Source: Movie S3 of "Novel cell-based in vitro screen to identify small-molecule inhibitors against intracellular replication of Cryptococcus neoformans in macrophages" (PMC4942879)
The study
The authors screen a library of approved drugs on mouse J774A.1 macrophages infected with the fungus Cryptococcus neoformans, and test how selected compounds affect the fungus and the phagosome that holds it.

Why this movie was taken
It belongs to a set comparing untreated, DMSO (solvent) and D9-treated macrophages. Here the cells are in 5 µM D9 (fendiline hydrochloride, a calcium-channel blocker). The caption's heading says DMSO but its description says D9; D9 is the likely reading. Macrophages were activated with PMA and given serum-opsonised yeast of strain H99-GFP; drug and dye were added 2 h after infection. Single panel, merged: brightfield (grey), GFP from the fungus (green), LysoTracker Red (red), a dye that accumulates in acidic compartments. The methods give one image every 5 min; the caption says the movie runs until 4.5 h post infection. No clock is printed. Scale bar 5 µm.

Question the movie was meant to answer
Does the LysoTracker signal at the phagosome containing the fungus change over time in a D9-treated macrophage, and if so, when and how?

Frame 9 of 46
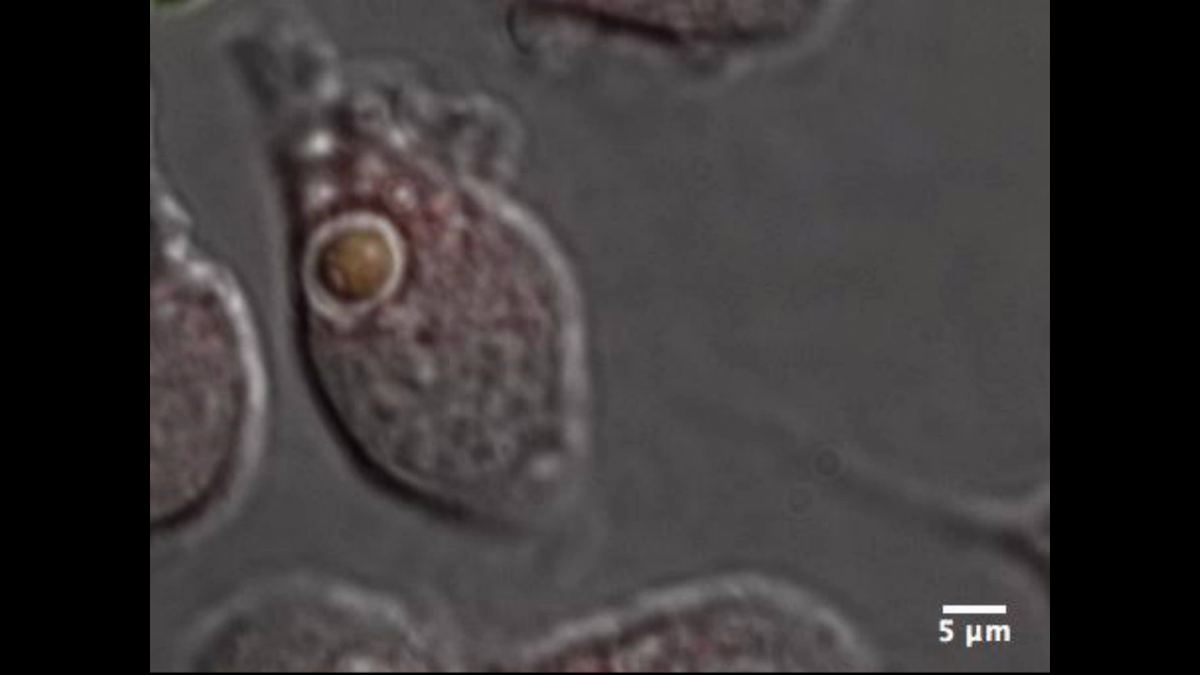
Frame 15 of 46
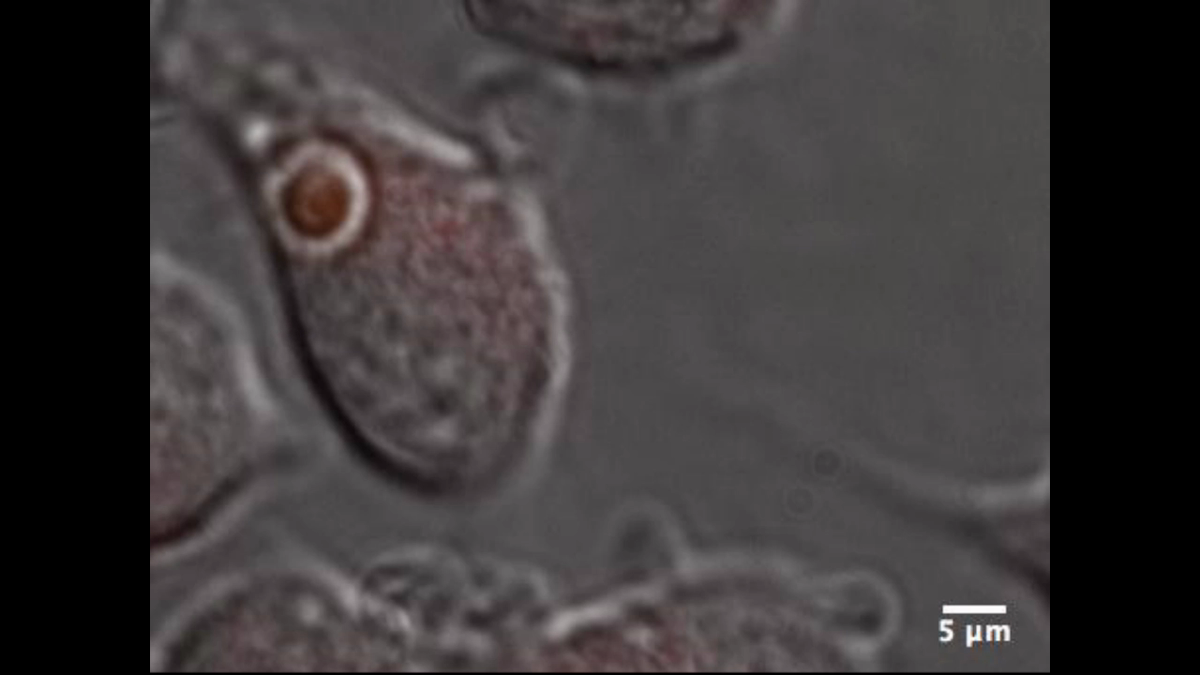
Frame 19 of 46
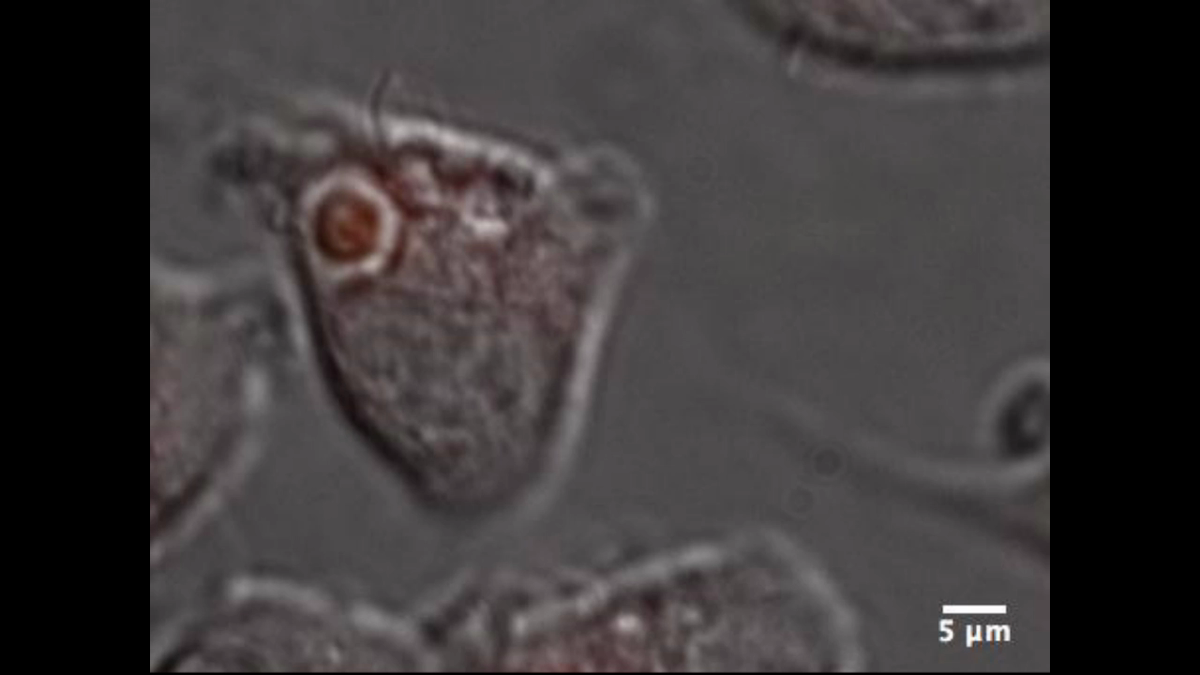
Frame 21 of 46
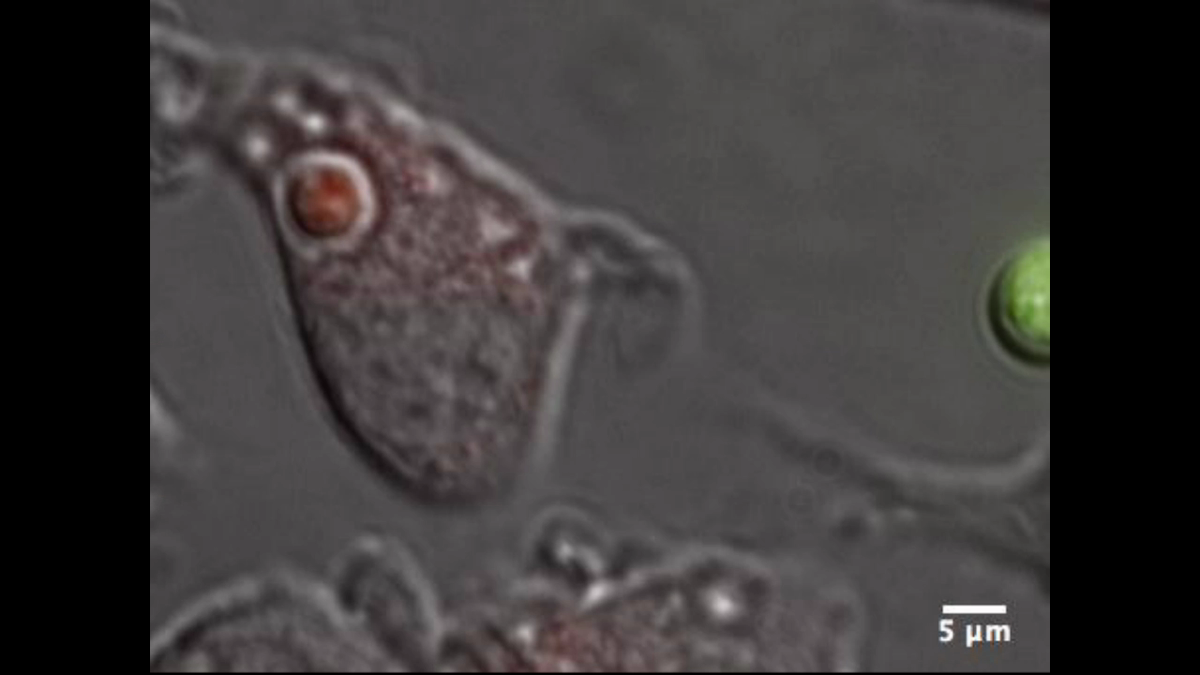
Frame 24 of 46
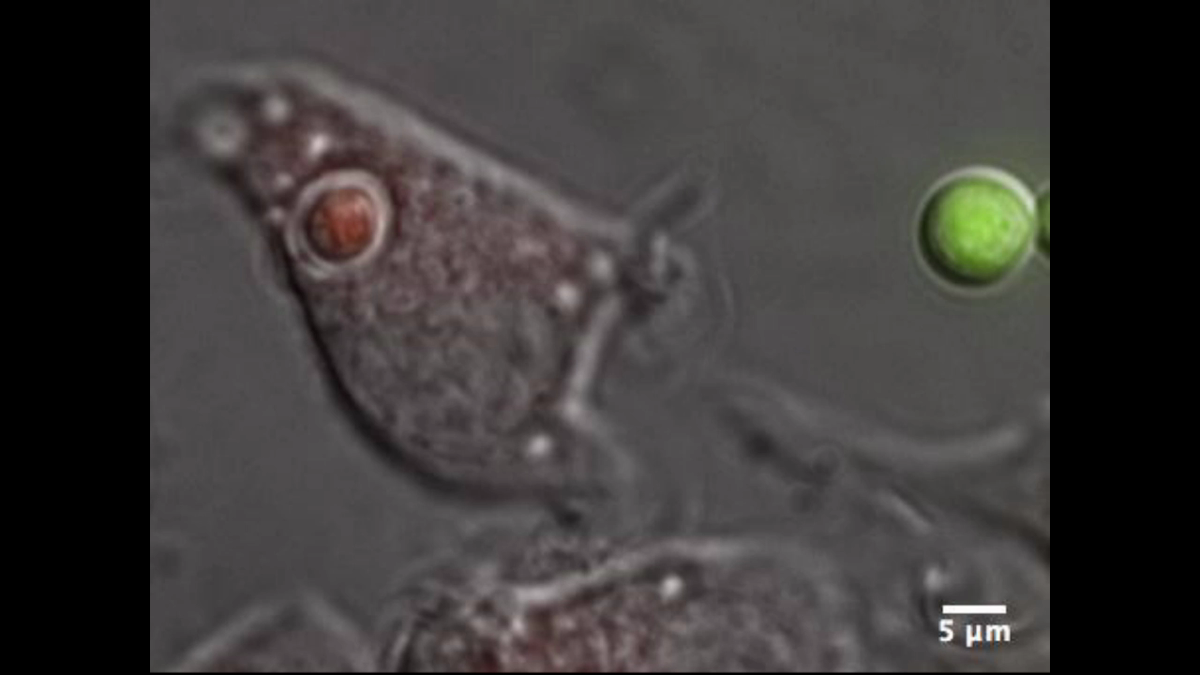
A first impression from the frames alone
LysoTracker fills the fungus itself instead of ringing it, and stays there for most of the movie. Seen: dye covers the yeast body, the pale rim never carries a complete ring, and the signal fades only slightly while nearby macrophage vesicles come and go. Inference: the fungus has become the dye-holding compartment, through an acidified cytoplasm, its own vacuole, or binding to damaged contents. A phagosome score based on 'LysoTracker positive' would then mix phagosome pH with fungal death. This matters for reading the drug effect.

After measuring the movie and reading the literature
Acid dye fills the engulfed yeast itself
In the one drug-treated macrophage filmed, the engulfed yeast abruptly loses most of its green protein and its body then fills with an acid-seeking red dye, a pattern other workers have used as a sign of fungal death.

Nothing in this movie can prove that the yeast died: there is no viability dye, membrane marker or optical section, and only one fendiline-treated yeast is filmed. What is seen in that one of one is clear. The dye lies over the yeast body, not in the pale rim round it.

The engulfed yeast starts bright green. Between frames 3 and 4 its GFP falls from 84 to 37 units and by frame 7 to 22. Red, corrected for the leak of the green display colour and for surrounding macrophage signal, passes a quarter of its plateau at frame 7-8 and half at frame 10, whichever leak value is used. It stays high, 56-66 units through frames 21-43 and 50-56 at the end, while nearby macrophage red falls from about 16 to 7.

Could a surrounding layer project over the body? A filled sphere fits with error 0.8-2.1; a shell at the rim 5.5-10.4 and a filled capsule space 4.8-9.6, even with generous blur. The DMSO yeast shows the measure can find a weak partial ring. A thin layer pressed on the yeast surface fits almost as well early on and is not excluded.

The likeliest meaning is that the yeast lost integrity in an acidifying phagosome and then took up dye. GFP-negative extracellular yeasts in the dye are not red: one in this movie over eight frames and five views in the untreated movie. So lying GFP-negative in dye does not seem enough, though their history is unknown. Acid trapping, binding to digested contents and acid dimming of GFP cannot be separated. Some control yeasts also carry red, apparently from overlying macrophage vesicles.

The source paper pictures the red body in Fig. 4D but names it phagosomal accumulation. Its heat-killed yeast score almost 100%, and it allows that the drug is 'killing or disabling' the fungus; free yeast grow normally in the drug (Fig. 3C). In Candida, LysoTracker Red entry with GFP loss is already used as a death proxy, while others score acidification by a halo.

The warning that a positive score can mix acidity with fungal death is therefore fair, but this is a new example of a known effect. What remains is the order: GFP loss precedes filling, where the Candida study calls them concomitant. That does not show death before acidification, because low pH could dim GFP first, and one cell cannot say how often it happens.

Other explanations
1. Dye in a layer outside the yeast, projected over it (15%). A shell at the visible rim or a filled capsule space fits clearly worse than a filled body. A weak partial ring can be detected by the same measure in the DMSO movie (20 at 36 px, 8 at centre, 9-12 outside), though strong green is subtracted in that core and no simple shell fits it well. A layer tight on the yeast surface is not excluded, least of all early.
2. Dye bound to, or autofluorescence of, damaged contents regardless of pH (10%). Against: one GFP-negative extracellular yeast in the D9 movie, 8 frames, reads 1.7-1.8 against background 1.6-2.3, engulfed yeast 43-55; GFP-poor extracellular yeasts in S1, 5 views, read 0.1-2.1 against -0.4-2.2, four of the views out of focus and identity not tracked. Their history is unknown; binding after phagosomal digestion stays possible.
3. Acid vacuole of a live yeast (5%). Early red covers the whole body and GFP is lost; late narrowing leaves some room.
4. Green leak or merge artefact: rejected, red rises as green falls and the order holds for leak 0.55-0.64.
5. Photobleaching of GFP: unlikely, a step loss while extracellular yeasts stay green later.

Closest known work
Nearest: PMC11482207 (opened): Candida albicans in macrophages becomes permeable to LysoTracker Red with growth arrest, refractive change and GFP loss, used as a death proxy. Same: dye in the fungal body plus GFP loss. Different: Candida hyphae, no fendiline, events called concomitant. Left as new: one Cryptococcus example under fendiline, with GFP loss a few frames ahead of filling.

PMC9589029 (opened): includes C. neoformans; scores acidification by a LysoTracker halo. Same dye; different readout.

PMC11050866 (opened): C. neoformans in J774 with LysoTracker, read as loss of macrophage dye (phagosome leakage), with heat-killed controls; dye inside yeast not mentioned in the passages read.

PMC9538179 (opened): search for LysoTracker, heat-killed and dead gave no match; its abstract describes a pH dye on the fungus.

PMC4006850 (not opened; abstract): heat-killed C. glabrata in acidified phagosomes, viable ones not.

PMC4324242 (not opened; abstract): viable, not killed, Candida delay phagosome maturation.

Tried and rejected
Green leak: measured, subtracted and varied. Saturation and repeated frames: none. Rim shell: modelled with narrow then wide blur; it still loses, by less than first reported. Automatic red-disc search: 36 in the main movie; the 12 printed match the tracked yeast; the S2 discs printed (of 48) have no green and by eye are macrophage lysosomes; the three in S1 are scattered and not a persistent disc. Extra GFP-poor extracellular yeasts in S1: not red. Minutes not claimed: 46 frames at 5 min is 3.75 h, yet Fig. 4D labels a panel resembling frame 40 as 4 h.

